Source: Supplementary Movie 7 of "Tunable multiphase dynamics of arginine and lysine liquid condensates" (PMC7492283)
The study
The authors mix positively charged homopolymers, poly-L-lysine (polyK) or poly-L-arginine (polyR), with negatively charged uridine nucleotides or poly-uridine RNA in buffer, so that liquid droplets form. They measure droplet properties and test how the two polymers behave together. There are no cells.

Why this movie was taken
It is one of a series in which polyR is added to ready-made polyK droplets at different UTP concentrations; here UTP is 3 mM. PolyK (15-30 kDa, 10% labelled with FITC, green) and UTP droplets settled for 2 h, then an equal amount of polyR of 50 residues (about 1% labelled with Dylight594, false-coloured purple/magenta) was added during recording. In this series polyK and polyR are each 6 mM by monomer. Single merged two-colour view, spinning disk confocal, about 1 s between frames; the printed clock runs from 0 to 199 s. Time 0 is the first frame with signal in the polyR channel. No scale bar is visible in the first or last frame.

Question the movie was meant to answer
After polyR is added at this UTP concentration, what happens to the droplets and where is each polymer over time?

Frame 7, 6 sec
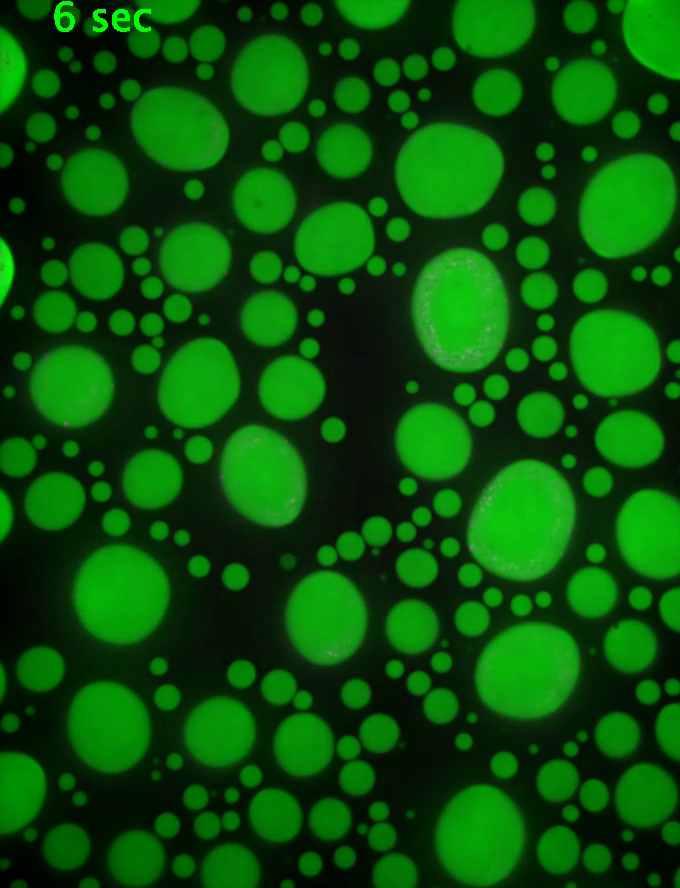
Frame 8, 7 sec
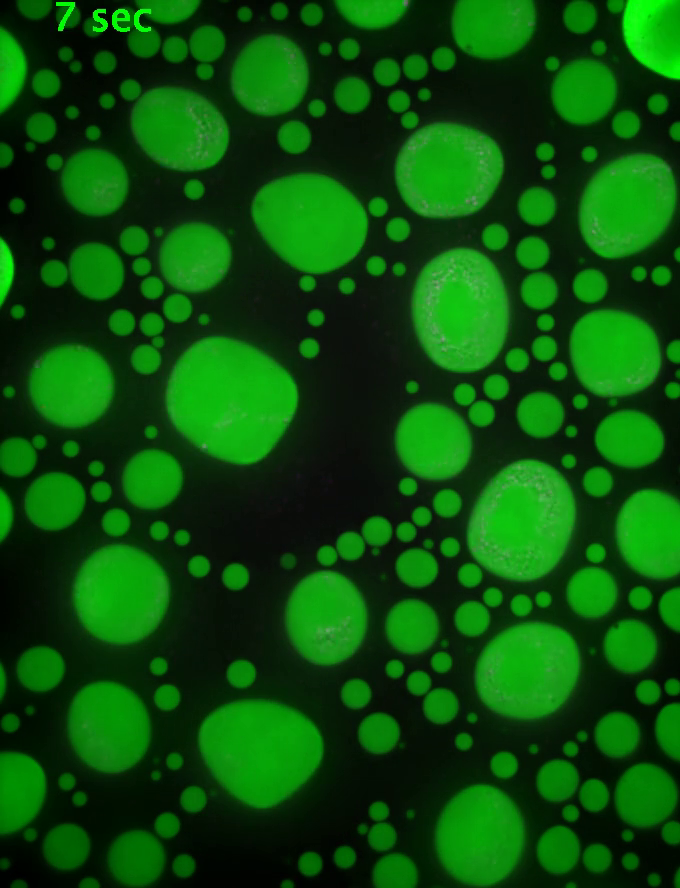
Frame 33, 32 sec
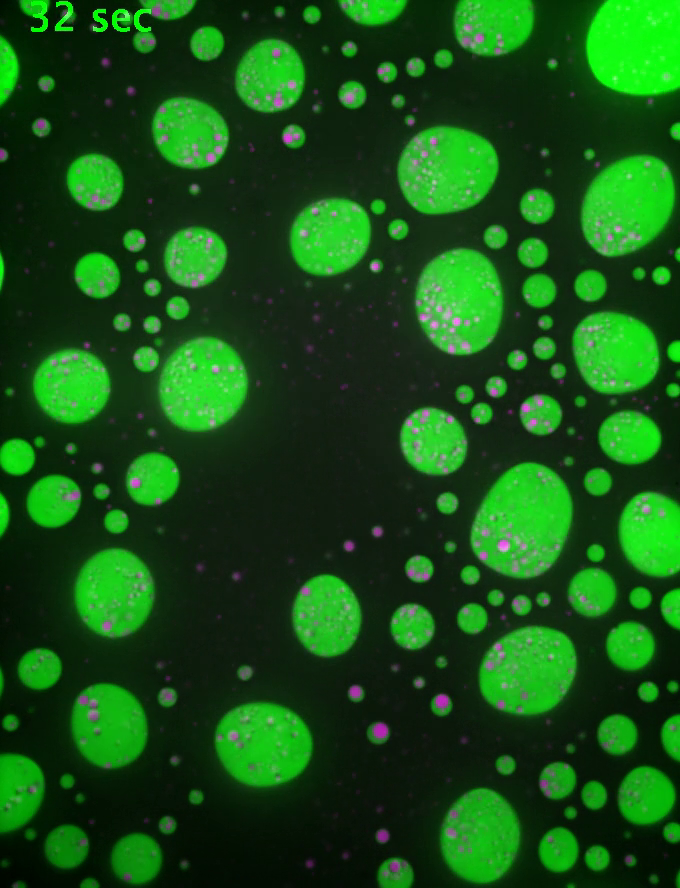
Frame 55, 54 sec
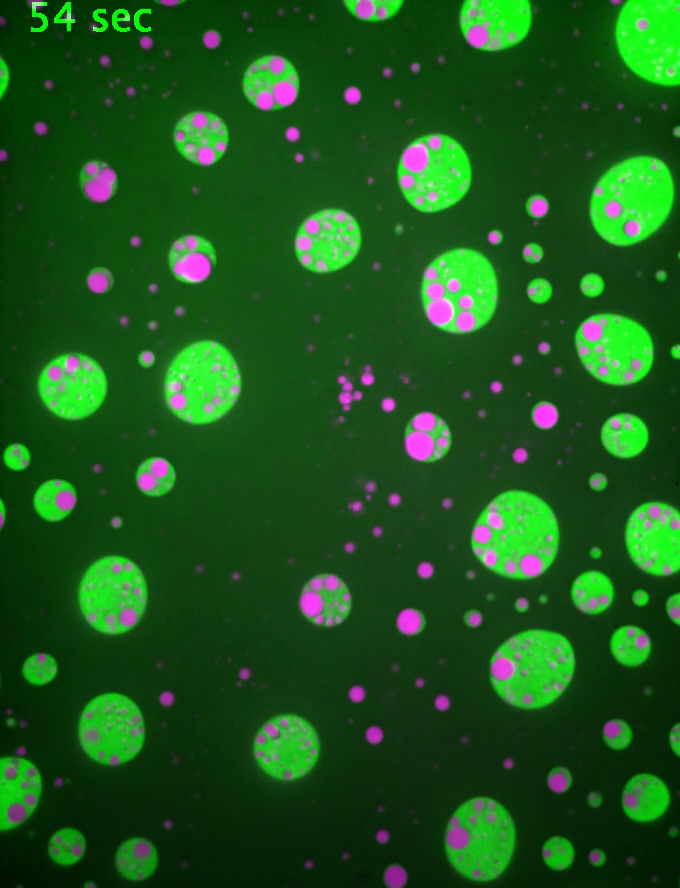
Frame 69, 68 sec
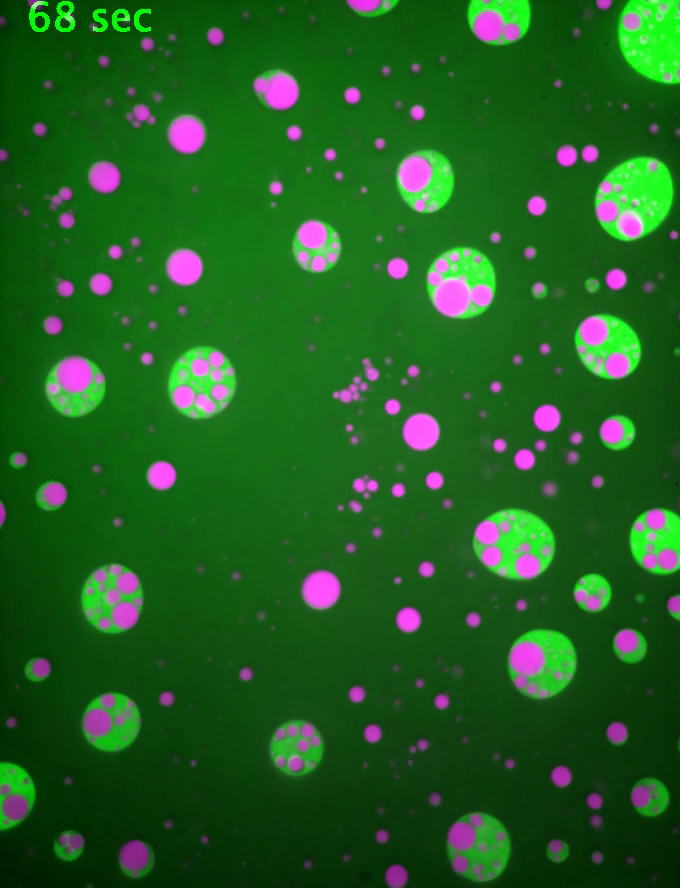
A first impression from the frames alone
Nested polyR-in-polyK liquid is a transient state on the way to a single polyR condensate. Frames show polyR-rich domains with sharp edges inside polyK liquid. They coarsen, and polyK then disappears until only polyR spheres remain. Two condensed liquids therefore coexist visibly for tens of seconds, although the end state has one condensed phase. Inference: polyR enters and demixes faster than UTP is withdrawn from polyK, so the nested state is set by kinetics. The same image at one time point could be mistaken for stable multiphase coexistence.

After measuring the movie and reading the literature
Nested polymer droplets form, then lose their shell
When poly-arginine is added to poly-lysine droplets, arginine-rich drops grow inside them and the lysine liquid dissolves within about two minutes; the paper already shows this, and also shows that the same mixture made directly keeps both liquids for a day, so the bare drops need not be the settled end state.

Three things cannot be tested here: where UTP goes, what a polyR-free addition does, and what the mixture is at equilibrium. The movie settles only the sequence of shapes.

That sequence is clear. A few seconds after poly-arginine (polyR) arrives, fine speckle appears inside large poly-lysine (polyK) hosts. In the host followed by eye the specks fuse into one sphere with a polyK cap, and the cap dissolves. Objects holding both liquids rise from none at 8 s to 53 at 40 s and fall to 1-3 after 112 s, while polyK condensed area falls from 47.6% to about 0.1% at 168 s. Of 32 hosts tracked without merging, 25 were nested, for a median of 32 s, and 7 showed no detectable nested stage; a further 40 merged. Green in the solution rises about fourfold by 95 s.

It repeats in 2 of 2 other inversion movies opened. The nested stage is largely over by 40 s at 1.5 mM UTP and by 170-190 s at 4 mM. At 15 mM no inversion occurs in 308 s and hosts only dim, which excludes bleaching as the cause of loss and argues against simple dilution. PolyK added to polyR at 3 mM gives no polyK condensate in 298 s. Each condition is one movie, and the paper's own inversion times vary widely.

The interpretation holds in part. A transient nested state driven by competition for UTP fits all of this and is the authors' account. A single condensed phase as the end state at 3 mM is not supported: premixed samples show two phases at 3 of 3 times up to 24 h, which is the reader's own refuter, and the text reports polyK re-condensing over hours. Evidence against me is real, though: after polyR addition at 3 mM, 0 of 2 later images show clear shells. I therefore hold the overshoot reading at only 0.6. The claim that demixing outruns UTP withdrawal stays open: field-wide polyK area shrinks early, yet large hosts had lost little area when domains became detectable.

The source reports the phenomenon. Fig. 5c shows polyR nucleating in polyK hosts with polyK release, and Fig. 6a shows this condition. What is left is a discrepancy at 3 mM and 24 h between addition orders in Supplementary Fig. 5, resting on one image each. Matched z-stacks and dilute-phase measurements would decide whether it is lasting path dependence. The finding is sound as an observation, already published, and partly contradicted in its main inference.

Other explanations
1. One polyR phase is the true end state at 3 mM (first reader). For: no polyK host at the movie's end; 0 of 2 later inversion images at 3 mM show clear shells. Against: premixed 3 mM has shells at 3 of 3 times; the text reports re-condensation. About 0.2. It is right at 1.5 mM, where premixed samples have one phase.
2. Path dependence: both bare and shelled drops persist at 3 mM. For and against: same images. About 0.2.
3. Dilution or salt from the addition is the main cause. Needed test: buffer without polyR; not in the movies opened, and no addition volume was found in the passages read. Against: 15 mM hosts stay in place for 308 s, though excess UTP may protect them; polyR grows where polyK is lost. About 0.1 as main cause.
4. Bleaching, focus or display scaling. Against: the 15 mM movie dims without dissolving; host outlines shrink and host green brightens before loss. Under 0.02.
5. PolyR drops lie on or over hosts. Against: domains fuse within the host outline and exclude green in the same plane. No z-stack. Under 0.03 as a full account; external polyR drops also settle late.

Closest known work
Nearest: PMC7492283 (source, opened): same observation in text and Figs 5-6, plus the premix test the reader proposed. Left as new: only host-by-host durations and size dependence (25 hosts, one movie), a quantitative detail.
PMC9828839 (opened, passages): fuel-driven peptide/polyanion multiphase droplets with transitions only under kinetic control; differs in needing a chemical reaction cycle and sharing a cation rather than an anion.
PMC12232295 (opened, passages): UTP/poly-lysine/R10 nested droplets made by mixing; same kind of components and nesting, differs in studying alpha-synuclein wetting, not inversion.
PMC7870978 (abstract opening only, not opened): competition for a shared partner demixes a condensate into stable coexisting phases.
PMC13042627 (abstract opening only, not opened): transient multiphase structures in artificial cells are often short-lived; fixes them by cross-linking.

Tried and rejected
A first host-tracking script, which included the 4 mM movie, returned nothing; its faster replacement covered the main movie only. No clear green shells by 199 s in the enhanced green channel, limited by compression and crowding. Movie 3 (polyK added to polyR, 3 mM): pixels 45 grey levels above dilute green stay at or below 0.3% to 298 s; a similar threshold finds 47.6% polyK condensate at the start of the main movie. The rise of host green from 148 to 203 was not read as densification: out-of-focus light and 8-bit scaling could contribute. The 15 mM patch reading is noisy between frames 1 and 20 (86.5, 109.9, 87.8). Searches gave no closer match than the source.

